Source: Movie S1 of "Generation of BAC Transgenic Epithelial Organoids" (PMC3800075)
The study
The authors work on putting bacterial artificial chromosomes (BACs, which can carry a whole gene with its own regulatory regions) into mouse and human intestinal organoids, to make fluorescent reporter lines without first making transgenic mice. Organoids are three-dimensional cultures of gut epithelium grown in matrigel.

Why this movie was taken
It is a proof of concept for time-lapse imaging of such a line. It films one mouse small-intestinal organoid carrying a 120 kb BAC with the core histone H2A gene tagged with EGFP at its C-terminus. Green is H2A-GFP, a chromatin label that marks cell nuclei; nothing else is labelled. It is a single panel, filmed on a spinning disk confocal microscope and shown as a 3D reconstruction. The movie covers 36 h at 2.4 frames per hour (about 25 min apart). No clock or scale bar is seen in the first and last frames, and the file repeats many frames. No treatment is stated for this movie.

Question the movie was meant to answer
What happens to the organoid's overall shape, and to the number and arrangement of its labelled nuclei, over a day and a half?

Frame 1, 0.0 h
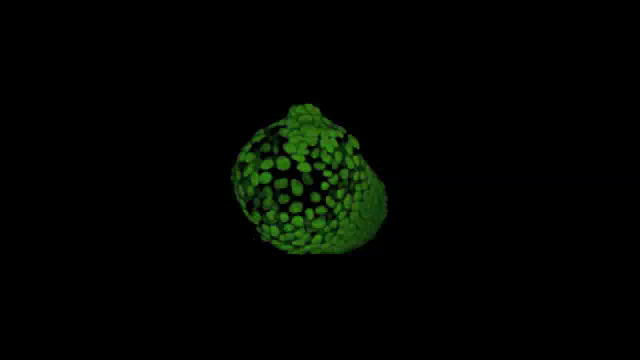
This small-intestinal organoid is a closed, single-layered epithelium around a fluid-filled lumen, growing in matrigel with its basal side outward. In such cultures, Lgr5 stem cells sit among Paneth cells in crypt-like buds, where Wnt and Notch signals keep them and their transit-amplifying daughters dividing. Cells leaving the buds differentiate in the villus-like wall and are eventually shed into the lumen. H2A-GFP is built into nucleosomes, so it reports where each nucleus lies and can reveal condensed mitotic chromatin, but it does not identify cell types or show membranes. The movie asks how cell production and tissue folding remodel this epithelium over 36 h.

At the start, the organoid is a rounded cyst with uneven cell density. Across the wall facing us, nuclei are large, oval and widely spaced, as expected if broad, thin cells are stretched around an inflated lumen; at the rim they appear flattened edge-on. Nuclei crowd together in a small knob at one pole and in a broad bulge on one flank, which suggests tall, narrow cells packed into early crypt domains. These are probably the proliferative zones, though packing alone cannot prove it, and I see no clear mitotic figure here.

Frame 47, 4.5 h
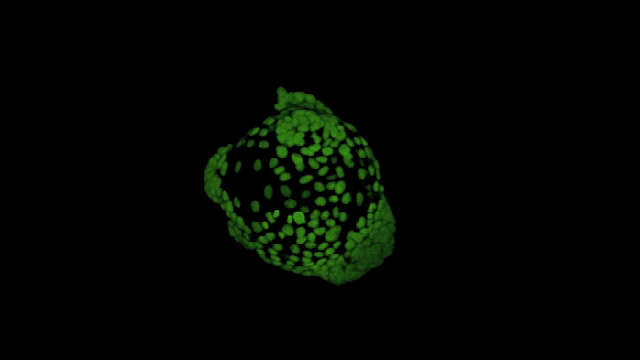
The organoid is growing by two linked processes: its lumen is expanding and its epithelium is adding cells. The cyst has widened by roughly a fifth and its projected area has grown by nearly half. Fluid following ions secreted into the lumen probably drives this, although new cells also supply wall area. Small, bright, paired chromatin masses appear in the thin wall from about 0.9 h, short bars and pairs recur at 2.1-2.6 h, and two clear neighbouring pairs show near 3.8 h. They fit sister chromatids separating in anaphase or telophase, with both daughters staying in the sheet. By 4.5 h, many wall nuclei are smaller and more numerous, as expected after a round of division, and about a quarter more nuclei can be separated on the visible side. My earlier suggestion that proliferation lies mainly in the crowded domains was therefore too narrow.

The epithelium is also folding. A third crowded domain bulges from the flank opposite the broad one, and a groove now separates the polar knob from a dense cluster beside it. These are probably emerging crypts; local cell shortening, crowding or apical constriction could bend them, but nuclei alone cannot distinguish these.

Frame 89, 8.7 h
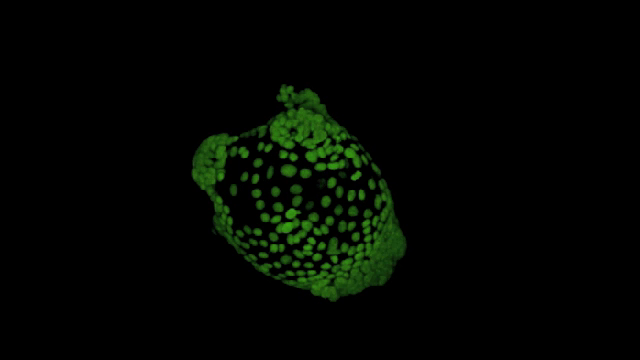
The organoid is now shifting from general inflation toward budding. Its outline gains about a tenth in width and length, but the cyst itself widens by less than a twentieth across its short axis, so most of the gain comes from elongation and from crowded domains pushing outward. The domain opposite the broad flank grows from a shallow cap into a rounded bud, with a concave shoulder where it meets the thin wall from about 7 h. The broad flank becomes lobed, and nuclei in the cluster below the polar knob ring a small dark gap, perhaps a bud seen end-on. Local division and apical constriction probably drive this, but neither is resolved in these domains.

The thin wall still divides: small, bright paired masses at 5.9 h and close-set pairs at 8.7 h fit recent daughters. Nuclei then become more evenly spaced, as if cells spread to share the surface.

One wall nucleus fades steadily into a faint, mottled patch, suggesting cell death, departure from the sheet or reporter loss. The knob's tip has loosened into small, round nuclei, so it may be shedding cells rather than forming a crypt.

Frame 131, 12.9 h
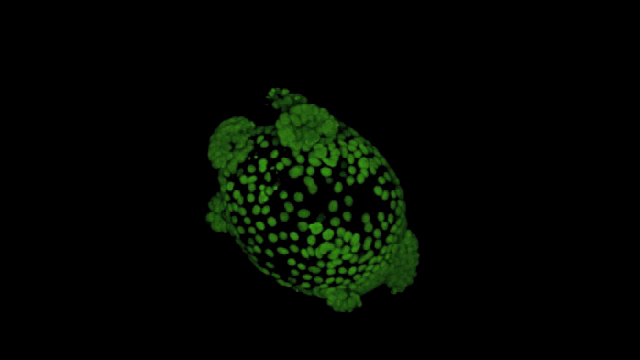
The organoid has largely stopped inflating, and its growth now shows as discrete buds. The broad flank resolves into two: its lower lobe becomes a separate knob from about 10 h, rounded by 12.9 h, while the other bulges outward with a saddle of crowded nuclei between them. The cluster below the polar tip fills its gap and becomes a dome, which supports its being a bud facing us. Proliferation and apical constriction probably still drive this bending. Another small two-lobed cluster appears on the opposite rim by 12.9 h, though slight rotation may have helped bring it into view.

The polar tip thins into scattered small nuclei, strengthening the case for cell loss there. Tiny chromatin specks in the wall near one bud at 12.9 h fit apoptotic fragmentation, but need following.

Faint wall nuclei persist for hours, so low reporter expression now seems likelier than death for these. One bright, knobbed nucleus also persists throughout, too long for ordinary mitosis.

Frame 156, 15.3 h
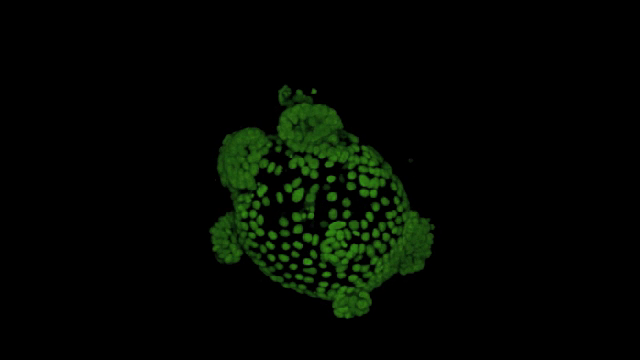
The organoid is putting its growth into budding while the main cyst shows no further net inflation. The small two-lobed cluster on the rim has become a large, rounded bud, enlarging in successive frames, so it is real growth even if slight rotation helps reveal it. In the wall facing us, the crowded patch tightens into a rounded cluster, with nuclei partly ringing its centre by 15.3 h. This is probably another crypt starting, through local division, inward cell movement or apical constriction. Small, bright bars beside it near 13.6 h could be mitotic chromatin, but I cannot follow their daughters.

The large dome now shows nuclei around a dark hollow, probably its lumen, unless its outer cap lies beyond the imaged depth.

Elsewhere in the wall, bright chromatin granules appear at 14.0 h and persist as a ragged, changing cluster through 15.3 h, which fits apoptosis better than mitosis. The specks near the neighbouring bud also persist for at least two hours before thinning, strengthening that earlier reading. Cell loss therefore accompanies growth.

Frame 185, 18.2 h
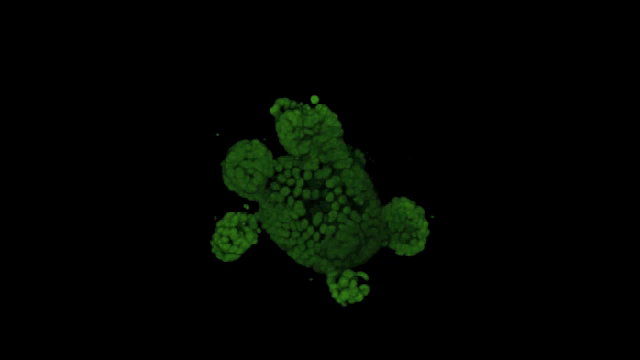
The central cyst is deflating while its buds persist. It narrows slowly from about 16 h, then faster, with the largest step between 17.7 and 18.2 h, and ends nearly a third narrower. Widely spaced wall nuclei draw together, so most of this crowding reflects a shrinking surface rather than new divisions. The lumen has probably lost fluid through absorption, a leak or a small rupture, perhaps helped by epithelial contraction. In other intestinal organoids, enterocyte fluid uptake shrinks the lumen and eases crypt folding, but the late acceleration also fits a leak.

With less pressure stretching it, the wall probably becomes taller and thicker. The buds keep much of their size and stand out on sharper necks, so the cyst's retreat, as well as growth, now exposes them. The crowded facing patch consolidates into a broader dense domain, though compression now weakens crowding as evidence for a new crypt. The ragged chromatin cluster breaks into faint specks by 16.8 h and disappears, supporting apoptosis followed by clearance or extrusion. Central dimming probably reflects depth rather than histone loss.

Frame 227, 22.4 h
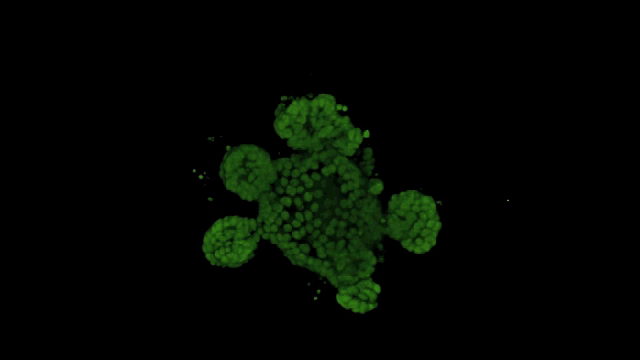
The organoid has moved from rapid deflation to a near-stable size, while some of its crypt-like buds keep growing. The central cyst stays within roughly a tenth of its 18.2 h width, reaching its narrowest near 20 h and then recovering slightly, so fluid loss and contraction have probably come close to balance with secretion. Wall nuclei are mostly round and separate, as expected in a less stretched epithelium.

The main bud on the broad flank and the second bud to form opposite it each widen by about a fifth, with many closely packed nuclei. The first opposite bud and the lowest bud barely change, so growth is uneven between crypts. Continued proliferation probably explains it, though I cannot follow individual divisions. The dense facing domain pushes past the receding wall from about 21 h and becomes a lobe beside the lowest bud, strengthening its reading as a new crypt. The large upper dome also gains a side knob.

Chromatin fragments accumulate outside several buds and drift away. On the dome's shoulder, a swollen round body at 20.3-21.0 h gives way to a smaller, brighter one, probably a dying cell. Some loss therefore appears basal, or debris escapes through breaks, rather than all entering the lumen; basal extrusion of some dead cells has been seen in other live-imaged intestinal organoids (PMC9388485).

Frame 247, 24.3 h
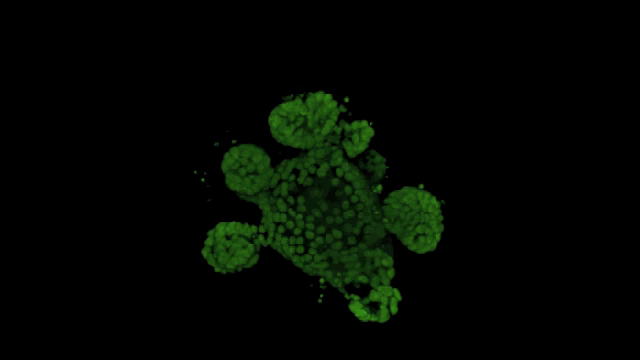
The organoid is reshaping its crypt-like buds while its central cyst stays near its deflated width. The upper dome's side knob separates into a small bud on a narrow neck by 24.0 h, and a domain beside it, until now a thin, dim row of nuclei behind the wall, thickens. The main bud on the broad flank enlarges by roughly a tenth. Continued proliferation with tightening at bud necks probably explains this, though no mitosis is resolvable.

The lowest bud changes most: its packed nuclei become a ring around a dark hollow from about 23.6 h, and a gap then opens at its neck. Its lumen may be opening as cells rearrange, but its outer cap may have left the imaged depth. Beside it, the dense facing lobe broadens and blends back into the wall, perhaps with slight local refilling, so my reading of it as a new crypt is weakened.

Near the neck of the broad-flank bud, a large round body shrinks into a small, bright one at about 23 h, fitting apoptotic condensation. Cell loss therefore continues alongside budding.

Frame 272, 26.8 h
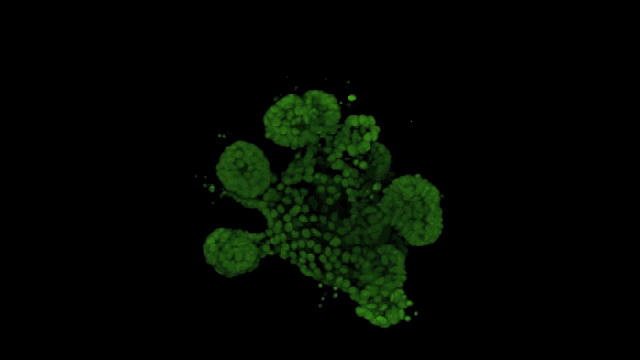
The organoid is drawing in one stretch of its cyst wall while its crypt-like buds continue to mature. The shoulder between the upper dome and the neighbouring first opposite bud recedes, mostly after 26.0 h, and dark gaps open among its nuclei. The lower cyst wall holds its place or moves slightly outward over the same time. A single lumen should push on the whole wall alike, so a local retreat probably reflects contraction or cell rearrangement there rather than general fluid loss, and it leaves the bud necks more exposed. That opposite bud lengthens by roughly a tenth, and its packed nuclei encircle a small dark centre, probably a narrow crypt lumen seen end-on. The domain behind the dome's side bud also becomes larger and denser, though it may partly be coming into view.

In the lowest bud, nuclei fill the hollow and neck gap between 25.1 and 26.0 h, too fast for division alone. An outer cap returning to the imaged depth, or lumen collapse, is likelier, so my lumen-opening reading is weakened. The adjoining lobe regains an arched, crowded edge, restoring some support for a crypt. New chromatin bodies beside the lowest bud from 26.0 h suggest continuing cell loss.

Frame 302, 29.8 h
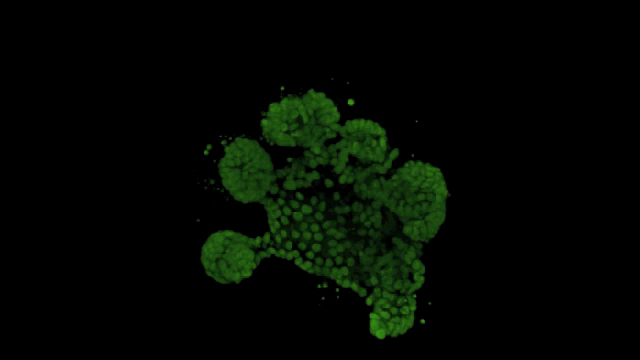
The organoid is partly refilling its cyst while its crypt-like buds keep growing. The lower cyst ends about a tenth wider, and the lobe above the lowest bud pushes outward as its packed nuclei spread into a looser, single-file edge. Renewed fluid secretion or resealing of a leak probably stretches this wall, so a stable crypt there now looks less likely. The necked buds keep their shape despite the refilling; in other intestinal organoids, inflating the lumen after budding likewise barely affects crypts (PMC11999871). The shoulder between the upper dome and the first opposite bud fills with nuclei by 27.8 h, then withdraws with dark gaps by 29.8 h. Its earlier recession was therefore reversible, as expected if lumen pressure competes with local contraction.

The broad-flank bud and the first opposite bud each lengthen by about a tenth, probably through continued proliferation. The dome's side bud grows markedly, mostly after 28.8 h, as the domain behind it disappears from view; merging or rotation fits this speed better than division.

Beside the neck of the broad-flank bud, a round chromatin body breaks into bright granules by 27.3 h, then dwindles and vanishes by 29.3 h, supporting apoptosis and clearance.

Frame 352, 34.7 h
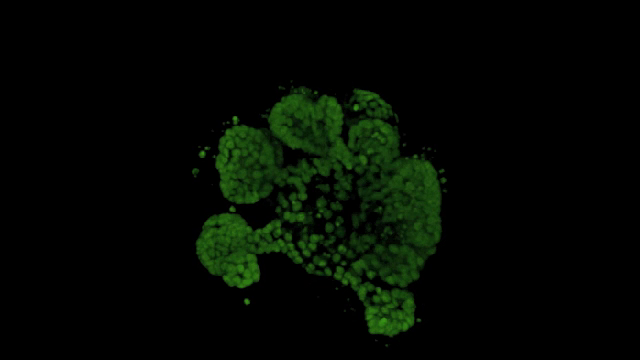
The organoid is drawing its cyst wall in again while one crypt-like bud subdivides and another broadens at its base. The shoulder beside the upper dome briefly refills by 30.6-31.5 h, then retreats. The wall between the two opposite buds follows, mostly after 33.0 h, its nuclei becoming irregularly clustered with dark gaps. Lumen fluid is probably lost again, letting the epithelium contract and fold.

In the second opposite bud, a curved groove outlines a rounded lobe from about 30 h, and the lobe projects beyond the bud's outline after 33 h as the bud lengthens by about a fifth. This resembles crypt fission, probably sustained by proliferation, though one lobe turning into view could look similar. The first opposite bud enlarges by up to a fifth. The main broad-flank bud loses its narrow neck between about 30.6 and 32.6 h, becoming a broad dome of crowded nuclei continuous with the wall; its base may be opening, or the bud may have tilted. Nuclei in the lobe above the lowest bud ring a dark hollow at 30.2-31.0 h, as in a crypt seen end-on, then pack together, so the crypt reading regains support.

The domain behind the dome's side bud reappears from 31.0 h, so it had been hidden rather than merged. New chromatin bodies outside the dome and the second opposite bud from 32.6 h suggest continuing cell death.

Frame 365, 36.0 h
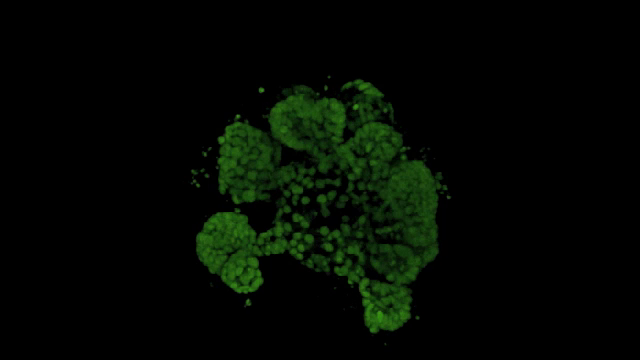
The organoid ends with its second opposite bud still subdividing while its cyst wall stays slack. The side lobe separates further as the groove deepens, and by 36.0 h its nuclei form a ring around a looser core. This strengthens the crypt-fission reading, with the ring perhaps a new lumen seen end-on, although slight rotation could expose it too.

The lower cyst wall draws in slightly, and the lowest bud sits closer to it on a shorter neck, probably through continued low pressure or contraction. Wall nuclei change neighbours too much between frames to follow divisions. Behind the dome's side bud, the domain opens into sparse nuclei with a flattened outer row, so it may be stretching or only partly within the imaged depth.

Two chromatin bodies outside the first opposite bud break into smaller granules from 35.6 h, supporting apoptosis. Over 36 h, a nearly smooth cyst has become a many-budded epithelium with roughly twice as many separable nuclei on its visible side, despite continuing cell loss.

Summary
This intestinal organoid turns cell production, lumen pressure and epithelial folding into a many-budded shape. At 0 h it is a rounded cyst, with widely spaced nuclei in a thin wall and crowded domains at one pole and flank. The cyst widens by about a fifth in the first 5 h, probably by fluid secretion, then hardly at all. Paired chromatin masses in the wall (0.9-8.7 h) fit cell division. From about 7 h the crowded domains bulge out as buds, probably early crypts. From about 16 to 18.2 h the cyst narrows by nearly a third. Its wall nuclei draw together while the buds persist on sharper necks. Several buds then enlarge as the wall partly refills (by 29.8 h) and stretches of it retract (26.8 and 34.7 h). One bud opposite the broad flank develops a side lobe from about 30 h, while the main broad-flank bud broadens at its base. Chromatin fragments from about 13 h onward suggest continuing cell death. Growth thus outpaces loss, although H2A-GFP cannot show which cell types are responsible.

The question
The organoid changes from a nearly smooth cyst into a small, slack central chamber surrounded by large buds, and its labelled nuclei clearly increase. The nuclei begin widely spaced in the wall and end mostly packed into buds, with the remaining wall nuclei irregularly clustered. The movie answers clearly for shape and arrangement: compare 0, 12.9, 22.4 and 36.0 h. It answers only partly for number. Separable nuclei on the visible side rise from about 170 to about 310 by 15.3 h, before deflation crowds them, and reach about 400 at the end. These are lower bounds for the visible side, because nuclei overlap, the deep side dims and rotation hides some domains. Divisions are suggested early in the wall, but I could not follow the lineages that built the buds.

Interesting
1. The cyst deflates abruptly near 18 h, then refills and retracts in part while its buds persist. A lysozyme-reporter organoid filmed in the same study also swells and then narrows by about 30%, over some 8 h, while its wall thickens and its buds remain, so this is not peculiar to one organoid. Lumen loss of 20-80% accompanies normal budding elsewhere, and budded crypts resist later inflation (PMC11999871). I am confident of the shape change but not its cause. A lumen dye with a membrane label could separate leakage from absorption, and forskolin or myosin inhibition could test each force.

2. Chromatin bodies gather outside the buds, some breaking into granules (35.6 h). Dying cells may leave basally, although healthy gut usually sheds cells into the lumen; both routes occur in other live-imaged organoids (PMC9388485). Death is likely; the exit route and any light damage are uncertain. A caspase reporter, membrane label and lower-light control would help.

3. Paired chromatin masses appear in the thin wall, outside the crowded domains. Progenitors may therefore persist in the stretched wall early on. I am moderately sure these are divisions. Faster imaging, EdU labelling and Lgr5 or differentiation reporters could identify the cells.

